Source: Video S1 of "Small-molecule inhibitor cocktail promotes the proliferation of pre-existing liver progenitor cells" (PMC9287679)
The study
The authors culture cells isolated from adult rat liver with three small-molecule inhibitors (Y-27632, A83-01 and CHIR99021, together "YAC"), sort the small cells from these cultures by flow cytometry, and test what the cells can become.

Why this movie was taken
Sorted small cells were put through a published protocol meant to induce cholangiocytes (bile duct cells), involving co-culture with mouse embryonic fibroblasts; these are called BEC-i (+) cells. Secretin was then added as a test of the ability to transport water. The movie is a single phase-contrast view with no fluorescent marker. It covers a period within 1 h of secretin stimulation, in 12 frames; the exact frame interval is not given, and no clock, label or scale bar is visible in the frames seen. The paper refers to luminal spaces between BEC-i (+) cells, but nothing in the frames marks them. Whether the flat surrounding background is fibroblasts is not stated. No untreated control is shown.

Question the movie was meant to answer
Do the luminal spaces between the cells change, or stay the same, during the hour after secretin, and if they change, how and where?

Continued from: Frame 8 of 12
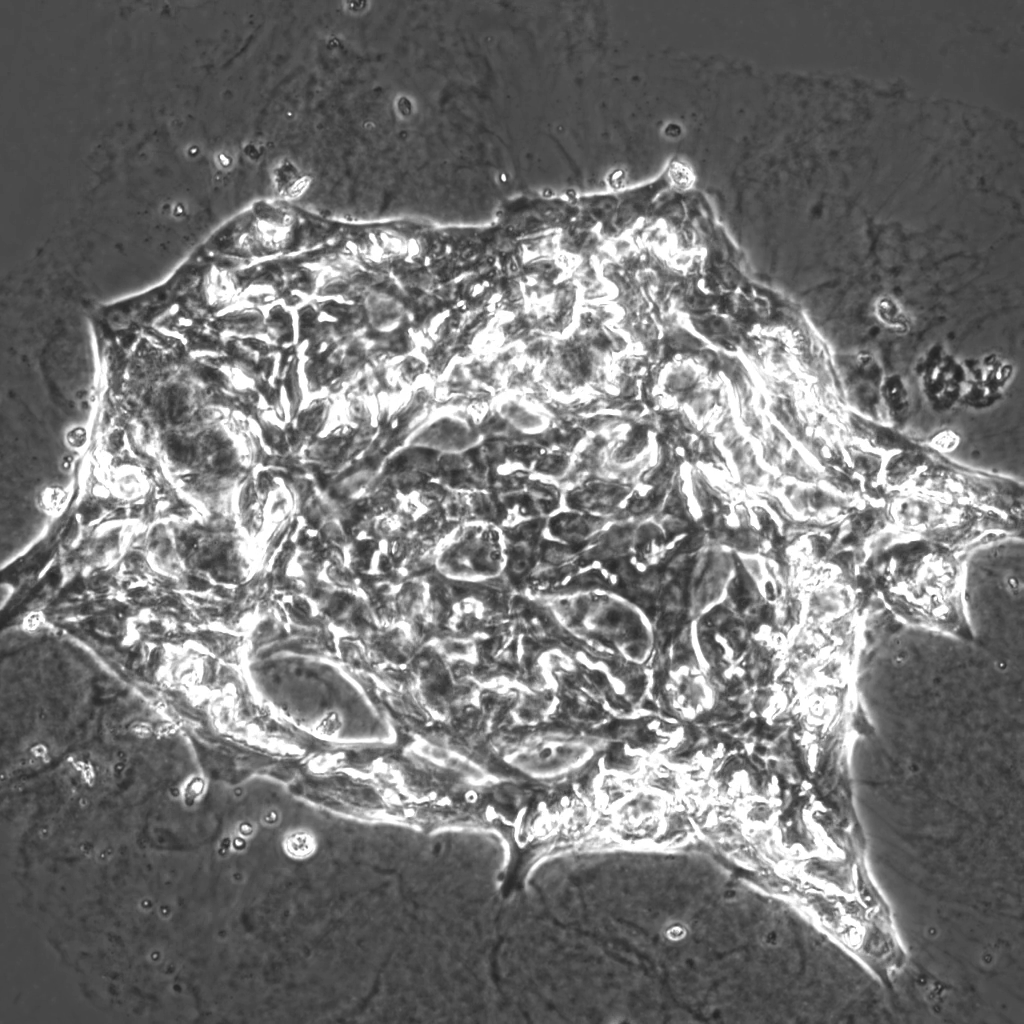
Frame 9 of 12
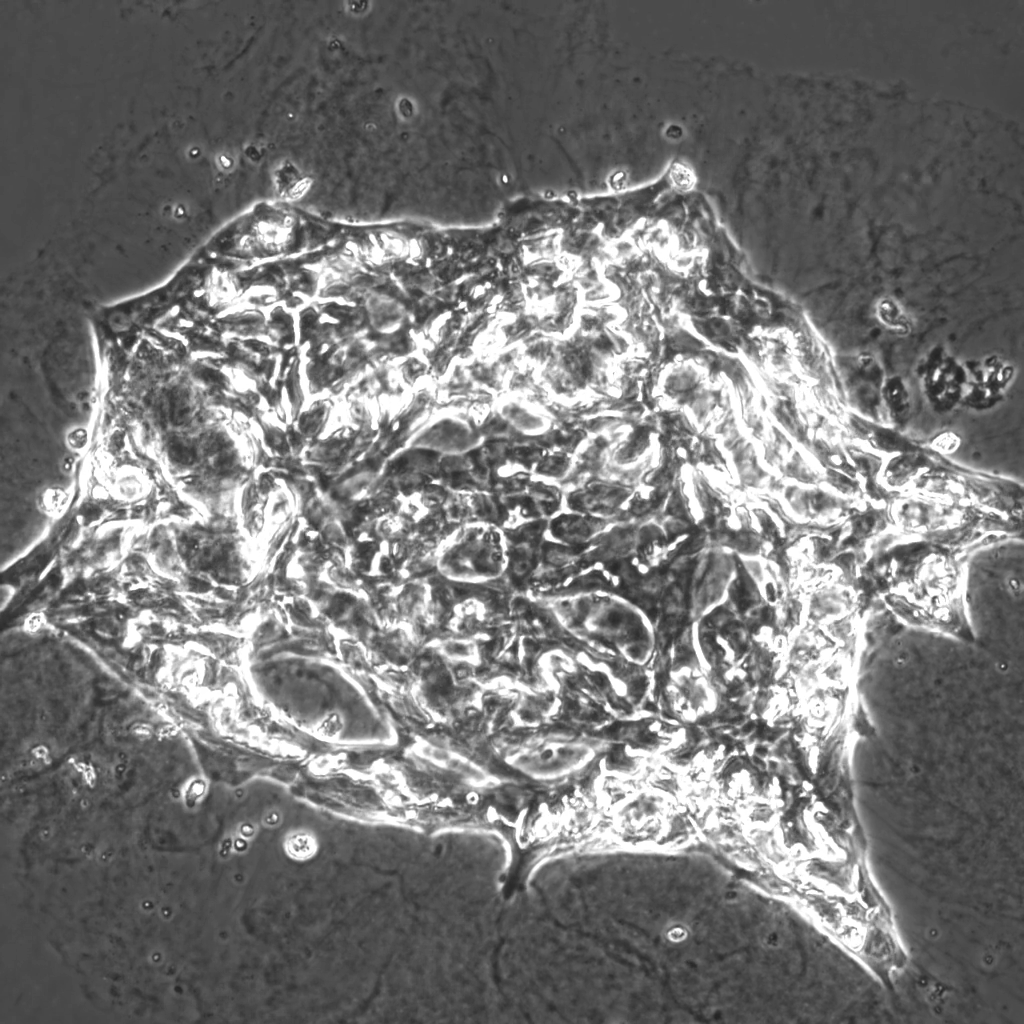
The cells between the large lower-left oval and the central space keep widening their clefts, and this is now among the most active parts of the island. Bright winding bands there thicken and a dark, smooth patch with a bright rim becomes plainer among them. The whorl-like clefts on the left also broaden strongly, and the upper-left branched seams thicken, especially the lower stem. Bright spaces now take up about 41% of the island.

Because each region keeps what it gained while others join, accumulating fluid in sealed or poorly drained clefts remains a good reading. Slow rounding of the cells that spread inward from the outer belts would look similar.

The upright cleft above the angular pair is holding its width, which fits a local balance between inflow and resistance. The central space, its neighbouring oval, the angular pair and the large lower-left oval keep their outlines, and the margin stays anchored, so the added volume, if it is volume, is not enlarging the island's footprint.

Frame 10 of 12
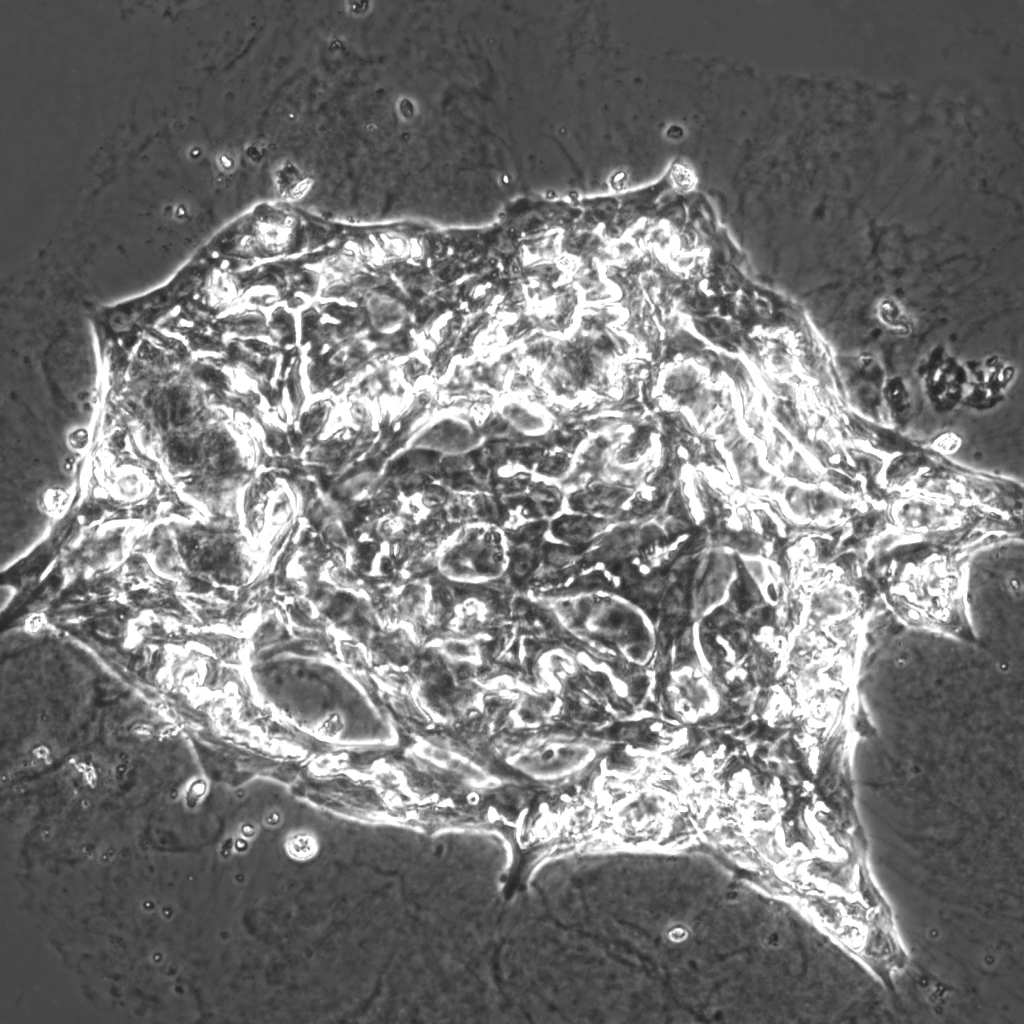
The island mostly keeps the widened spaces it has gained, and adds to them only modestly in this interval. The cells between the large lower-left oval and the central space show the clearest further thickening of their bright bands, and the whorl-like clefts on the left gain a little. The belt above the angular pair, the right margin and the lower right are now nearly steady. This is the slowest step so far, as expected if the clefts that filled first are now close to a balance of inflow against leakage and wall stiffness.

The grey patches on the left and below the upright cleft remain, smooth inside and brightly bordered, so they are a lasting change in how those cells are arranged. A lasting change in cell height or rounding would persist in the same way.

The central space, its neighbouring oval, the angular pair and the lower-left oval hold their outlines, and the anchored margin shows no squeezing of the colony.

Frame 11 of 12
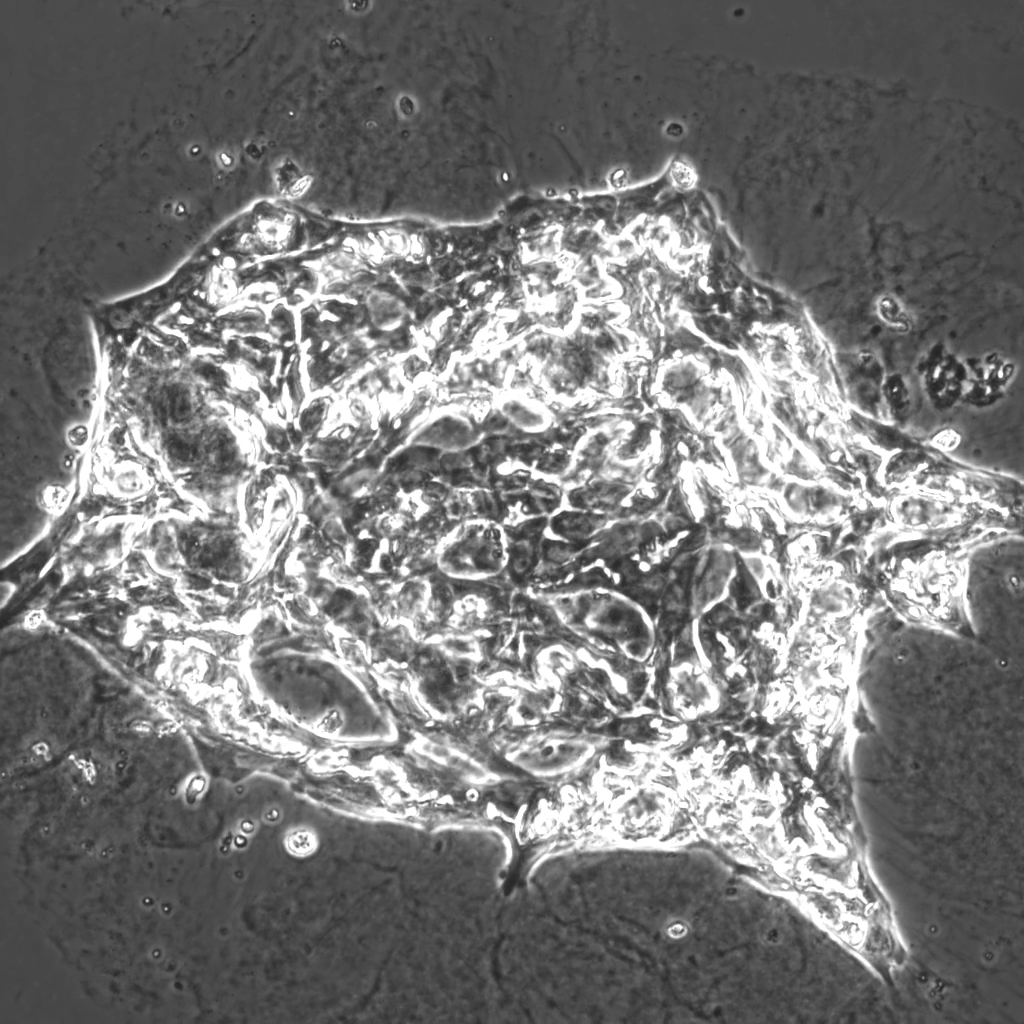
The inner cells continue to gain where the outer belts have slowed. Below the central space and beside the large lower-left oval the bright bands widen again, and the cells right of the central space now join in slightly, with a fuller slit above and left of the forked border. Slow inflow into clefts that started late would give this order, and so would late rounding of these cells.

At the edge of the lower right belt, near its border with the dark cells, a small round bright body has swollen out beside the crowded seams. It could be a fluid-filled pocket pinched between cells, or a bleb or a rounding cell, and the last two would not report secretion.

The central space, its neighbouring oval, the angular pair and the large lower-left oval keep their outlines despite the long observation. If they are sealed lumens, net inflow is too small to move their walls visibly; if they are open, they would not report secretion. The anchored margin again gives no sign of contraction.

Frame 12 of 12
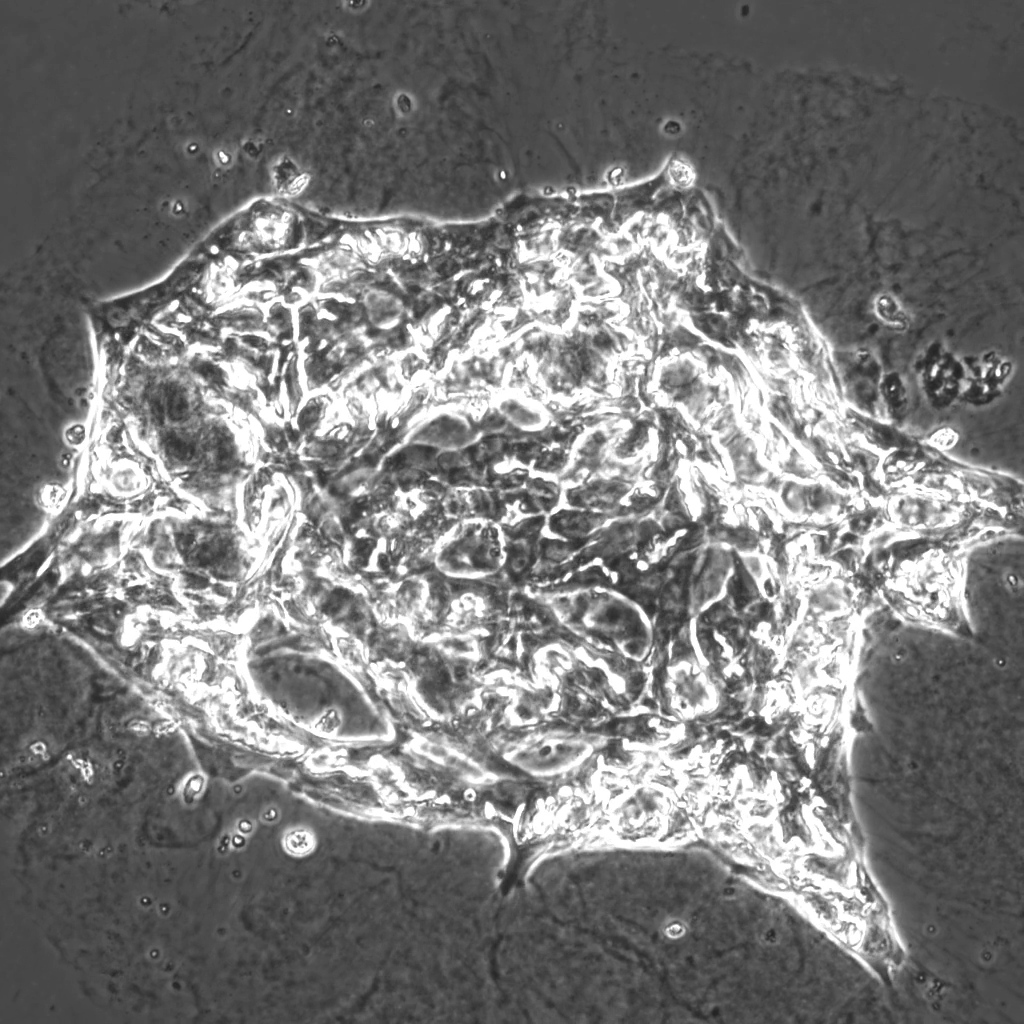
The colony is still widening its narrow spaces as the sequence ends. The inner bands below the central space and beside the large lower-left oval gain most, together with the whorl-like clefts on the left, while the right margin and lower right are steady. Nothing empties or collapses, so whatever filled these spaces is retained.

Across the movie the change is large and one-way. Bright spaces between and around the cells grow from about 24% to 46% of the island, starting in the outer belts and later reaching the inner cells, while smooth grey patches with bright rims form on the left and below the upright cleft. The central space, its neighbouring oval, the angular pair and the large lower-left oval nearly keep their outlines, and the island's footprint does not change. This fits cholangiocyte-like water transport into narrow, sealed spaces. Cell rounding or relaxation of the cells around their clefts would also fit, and without an untreated colony the change cannot be attributed to secretin, nor to particular channels.

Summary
The rat-liver-derived cells form a cohesive, anchored island with narrow, branching spaces between them. In bile ducts, secretin raises cAMP, the Cl⁻/HCO₃⁻ exchanger Ae2 secretes bicarbonate, and water follows through aquaporin 1 [PMC3237485]. Sealed spaces then swell. None of these molecules is visible here.

In frame 1 the spaces are mostly thin seams between small dark cells. From frame 2 onward they widen and brighten in every interval, and bright areas grow from about 24% to 46% of the island. The outer belts change first: above the angular pair, along the right margin, in the lower right and on the left. From frame 8 the cells below the central space and beside the large oval follow, while the right margin levels off. By frames 5 to 6 smooth grey patches with bright rims are distinct on the left and above the angular pair. A pale haze above the angular pair in frame 7 is local and passing. The medium and debris keep their brightness and sharpness, so exposure or focus drift does not explain the change. The island's footprint stays the same. Frames span under 1 h, but exact times are unknown.

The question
The spaces between cells do change: narrow seams become broader, brighter and more winding over most of the island, steadily from frame 2 to frame 12. The change is strongest in the outer belts, comes later below the central space, and is weakest around the central space. The large lower-left oval, central space, its neighbouring oval and the angular pair keep nearly the same outlines. Luminal filling is a reasonable reading, but thicker or rounded cells also brighten in phase contrast, so the bright area is not a volume. Relaxation is another possibility: in human hepatocyte-like cells, inhibiting Rho-kinase alone widens canaliculi within an hour [PMC4867683]. For comparison, stem-cell-derived cholangiocyte cysts grew only about 1.09-fold in size after secretin in an hour [PMC8586142]. The movie therefore answers partly: change and location are clear, while sealed lumens, water transport and dependence on secretin are not shown without markers or an untreated control.

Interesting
1. The widest pre-existing spaces barely change while narrow seams broaden. They may be gaps open to the medium, or lumens too large or leaky to swell. The difference is clear; its cause is uncertain. ZO-1 staining, confocal stacks and fluorescent dextran in the medium would distinguish these.

2. In the smooth grey patches the outlines of individual cells fade steadily from the start. They could be swelling lumens, fluid blisters beneath the layer, or cells spreading or pressing together. I am sure they appear, but not what they are. Live z-stacks with membrane and fluid dyes would tell.

3. The change runs from the outer belts inward, and the cells around the central space respond least, while the outer margin stays put. Differentiation, polarity, tension or secretin-receptor expression may vary across the island, with any added volume going upward or between cells. The order is well supported; its cause is a guess. Staining the same colony for CK19, CFTR and aquaporin-1, with vehicle, CFTR-inhibitor and Rho-kinase-inhibitor controls, would test this.

